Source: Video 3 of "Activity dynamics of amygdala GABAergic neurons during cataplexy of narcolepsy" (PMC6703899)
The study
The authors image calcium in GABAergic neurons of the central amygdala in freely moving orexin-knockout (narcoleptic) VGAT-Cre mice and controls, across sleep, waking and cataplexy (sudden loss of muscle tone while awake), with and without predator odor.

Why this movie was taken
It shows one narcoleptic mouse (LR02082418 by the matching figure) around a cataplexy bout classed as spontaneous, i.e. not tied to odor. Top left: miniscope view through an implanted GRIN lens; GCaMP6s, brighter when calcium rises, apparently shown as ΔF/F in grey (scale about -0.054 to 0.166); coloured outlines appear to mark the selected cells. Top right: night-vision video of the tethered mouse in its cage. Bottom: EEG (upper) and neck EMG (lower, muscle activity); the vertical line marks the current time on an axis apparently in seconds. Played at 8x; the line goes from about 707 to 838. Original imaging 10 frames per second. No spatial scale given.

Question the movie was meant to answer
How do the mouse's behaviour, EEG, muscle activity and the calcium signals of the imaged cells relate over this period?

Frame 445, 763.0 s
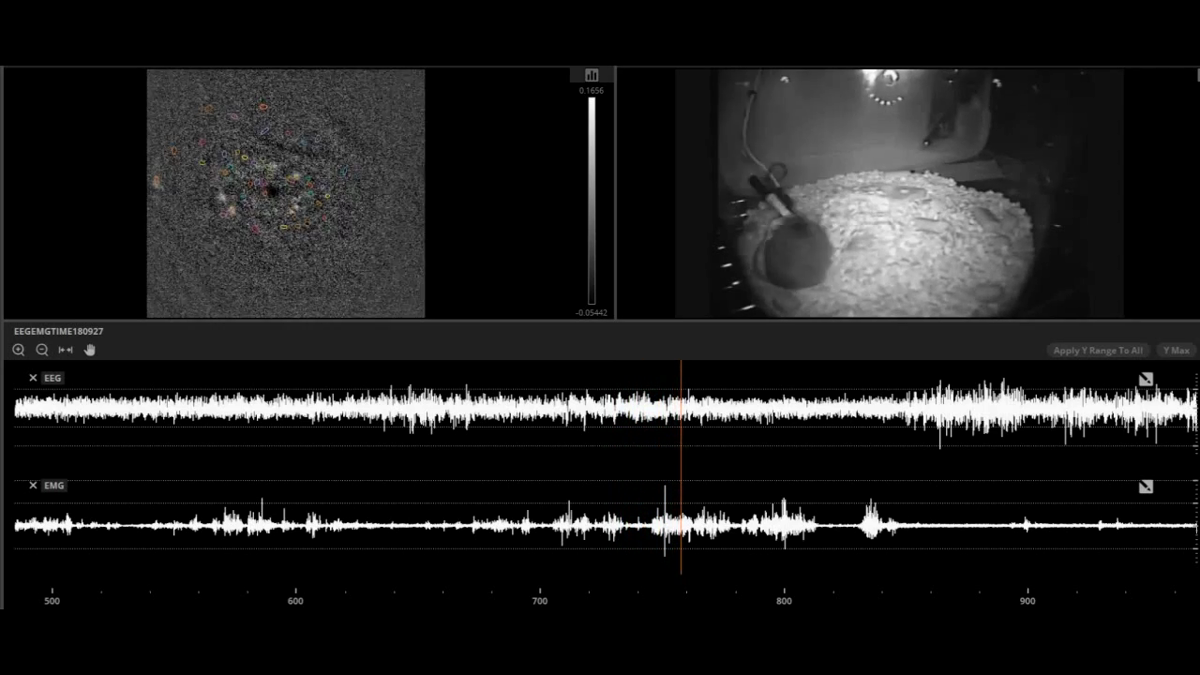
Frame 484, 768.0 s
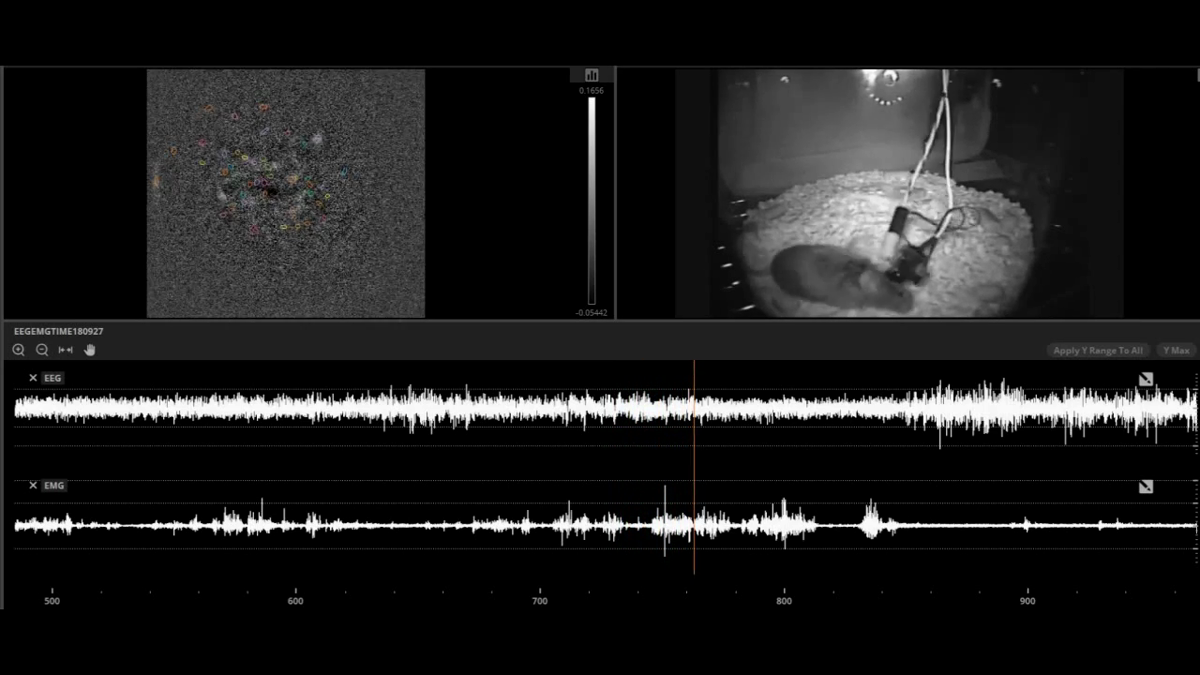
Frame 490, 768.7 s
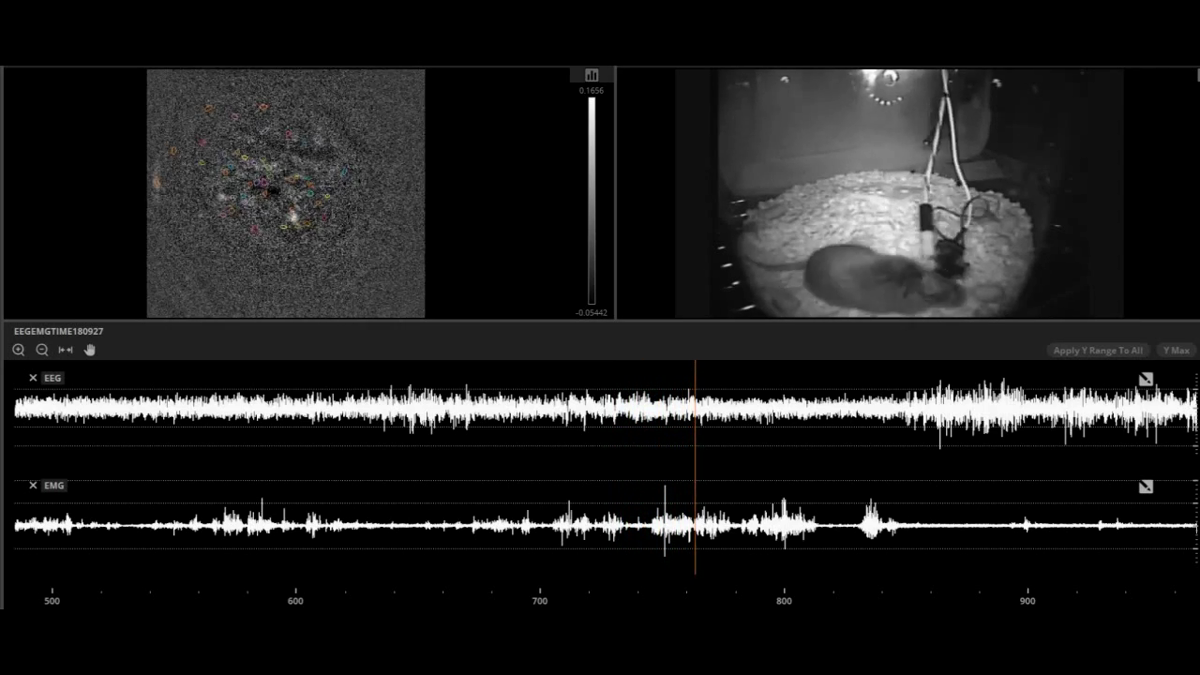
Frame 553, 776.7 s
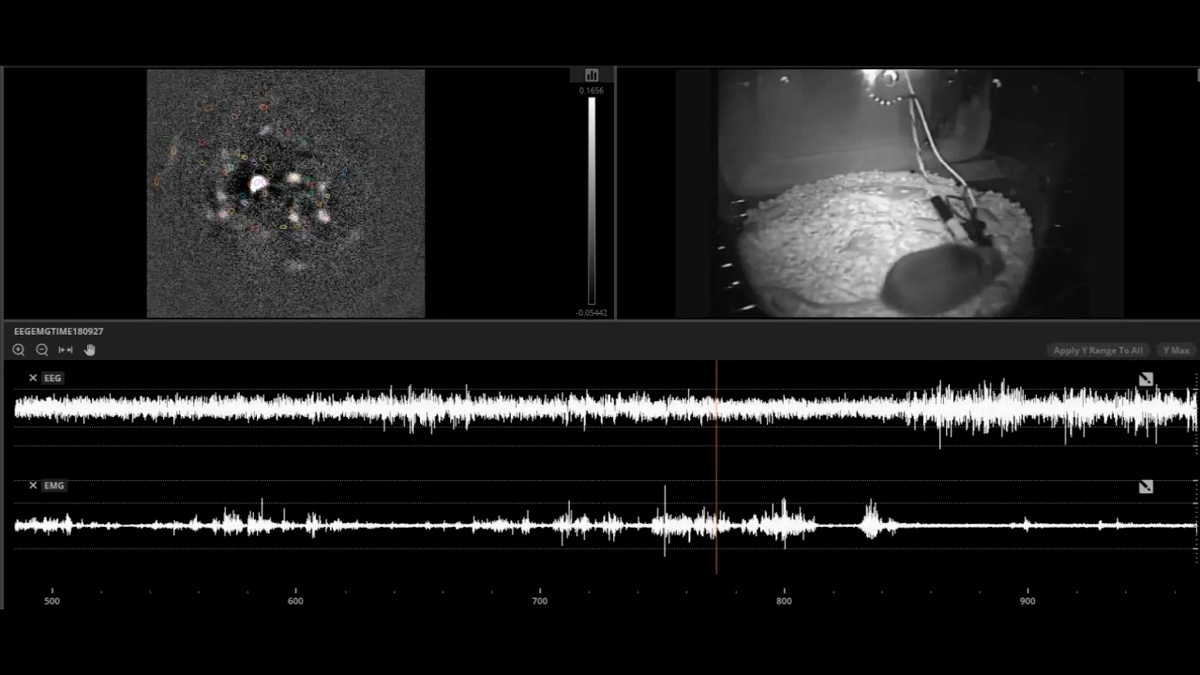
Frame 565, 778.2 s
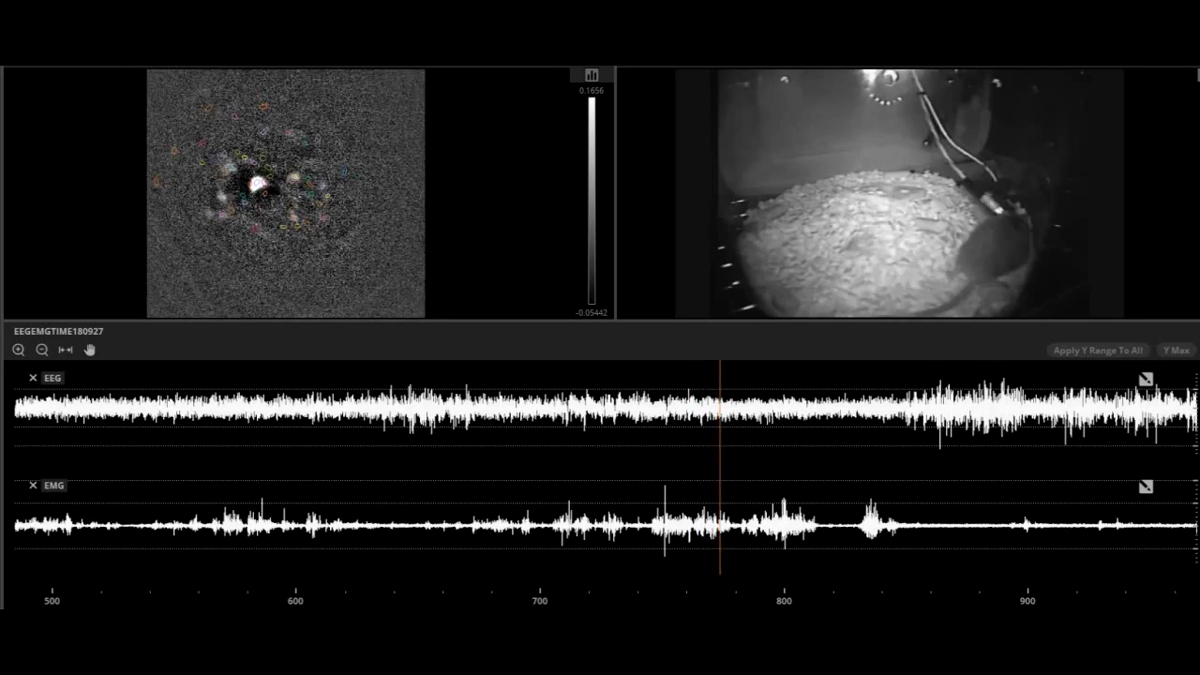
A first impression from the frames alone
The strongest co-activation depends on what or where the mouse explores, not on how much it moves. Seen: walking and turning near 745-756 s leave the field almost silent. A similar level of motor activity at 764-772 s, when the mouse reaches the other edge of the bedding and repeatedly moves its head, brings the strongest recruitment of the movie, with tone intact. Inference: these GABAergic cells may encode salience, a location, an odour or food item, or investigation, more than locomotion. This matters because such activity can be strong without causing cataplexy, so any cataplexy trigger would need a particular cell set, level or brain state.

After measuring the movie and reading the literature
Amygdala cells fire when mouse meets food-like pellet
In one episode in one narcoleptic mouse, central-amygdala cells fired together most strongly while the nose was at what looks like a food pellet, although similar muscle activity seconds earlier left them nearly silent; the authors already note that waking-active cells peak during eating.

First, what could not be tested. There is no second visit to the pellet or to that place, chewing is not resolved, and sniffing and head acceleration were not recorded. The cause of the burst is therefore inferred from one event in one mouse.

The burst itself is real. During walking and turning an average of 0.6 of 61 spots are active; during the burst, with nearly the same neck EMG, 16.8 are, with a peak of 22. In 60 earlier frames matched for motion and EMG the average is 1.2. Panel brightness and edge noise barely change, widely separated spots also join (12 of 27), and the authors' own traces show it. Gross motor activity does not explain this episode. The word 'strongest' needs limits: the back-wall period lights more spots at least once (36 against 31 of 61), and without the ten brightest burst spots its mean signal is higher.

Close-ups show what the mouse meets. A pellet-shaped object lies at the bedding edge; the nose reaches it, returns several times, then leaves, and the object looks shifted. Activity holds during contact and fades afterwards while the mouse is still on that side. A contact term fits mean activity better than motor terms or side of cage, and changing the window keeps R2 at 0.46-0.67. But eight spots are active before contact, and only 28 of 61 spots prefer contact to both alternatives. Food contact is the likeliest reading; anticipation, salience, jaw movement and place remain open.

In Video 4, labelled eating by the authors, the pattern correlates with the burst (0.53, null maximum 0.26). The back-wall pattern also exceeds its null, more weakly (0.30 against 0.18), so the match is graded rather than specific.

The main point is already in the source paper: waking-active cells were maximally active during eating, and Figure 4C plots this burst in a period labelled exploring, grooming and eating, about 40 s before cataplexy. Later imaging found food-responsive central-amygdala cells directly.

One loose end remains. Seven of ten hand-read burst rows recur late after odour exposure (p = 0.011) and back-wall rows do not (3 of 12). But four of ten also appear early after odour, the late-early difference is not significant (p = 0.45), and six of eleven late-only rows are outside the burst set. An eating contribution to the 'odour-induced' state in this mouse is possible, not shown.

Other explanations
1. Gross locomotion or EMG level: disfavoured for this episode; 60 matched frames average 1.2 active spots. But motor R2 exceeds 0.3 in 17 of 61 spots, so some motor-related signal is likely. 5% as the main cause.
2. Jaw or fine head movement: not measurable here and part of eating. 10%.
3. Place or arrival: right side + motor reaches R2 0.55 against 0.87 with contact; activity falls while the mouse stays right; with no revisit it is not excluded. 10%.
4. General salience or investigation: supported by the pre-contact rise and by the back-wall recruitment (up to 18 spots at once, 36 of 61 at some time; pattern correlation with the burst 0.37; only 2 spots have high means in both). 10%.
5. Motion, crosstalk or display: not the cause of the burst and the authors' traces show it; crosstalk may inflate counts. <2%.

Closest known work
Nearest: PMC6703899 (source, opened): AW-ON cells peak during eating, and this event is plotted. Left as new: only the motor-matched comparison for one burst, the visible pellet contact, and the tentative overlap with the post-odour rows.
PMC10208581 (passages opened): CeA Htr2a neurons imaged in freely moving mice respond to the presence of food and, after ghrelin, correlate with feeding. Same principle; different Cre line, designed tests.
PMC11954953 (passages opened): most CeM Htr2a and Sst neurons rise during food or water consumption, in reward-dependent ensembles.
PMC10230954 (passages opened): review describing the source as odour-driven hyperactivity; no eating confound in the passages seen.
PMC11723578 (abstract listing only, not opened): valence (~65%) and salience (~15%) coding in CeA; relevant to the salience rival.
Douglass et al. 2017: known only through its citation; not returned by the search.

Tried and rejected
Linear frame times (wrong because of the frozen opening). Outline segmentation (29-30 regions for 44 cells). Whole-image motion as the cause. Unaligned spot overlap between Videos 3 and 4: 3 of 7, too few to judge. 'The widest recruitment': rejected, the back wall has 36 of 61 spots ever active against 31. 'The ensemble returns mainly after eating starts': narrowed, since late versus early gave p = 0.45. 'Pellet contact explains most spots': rejected, 28 of 61.

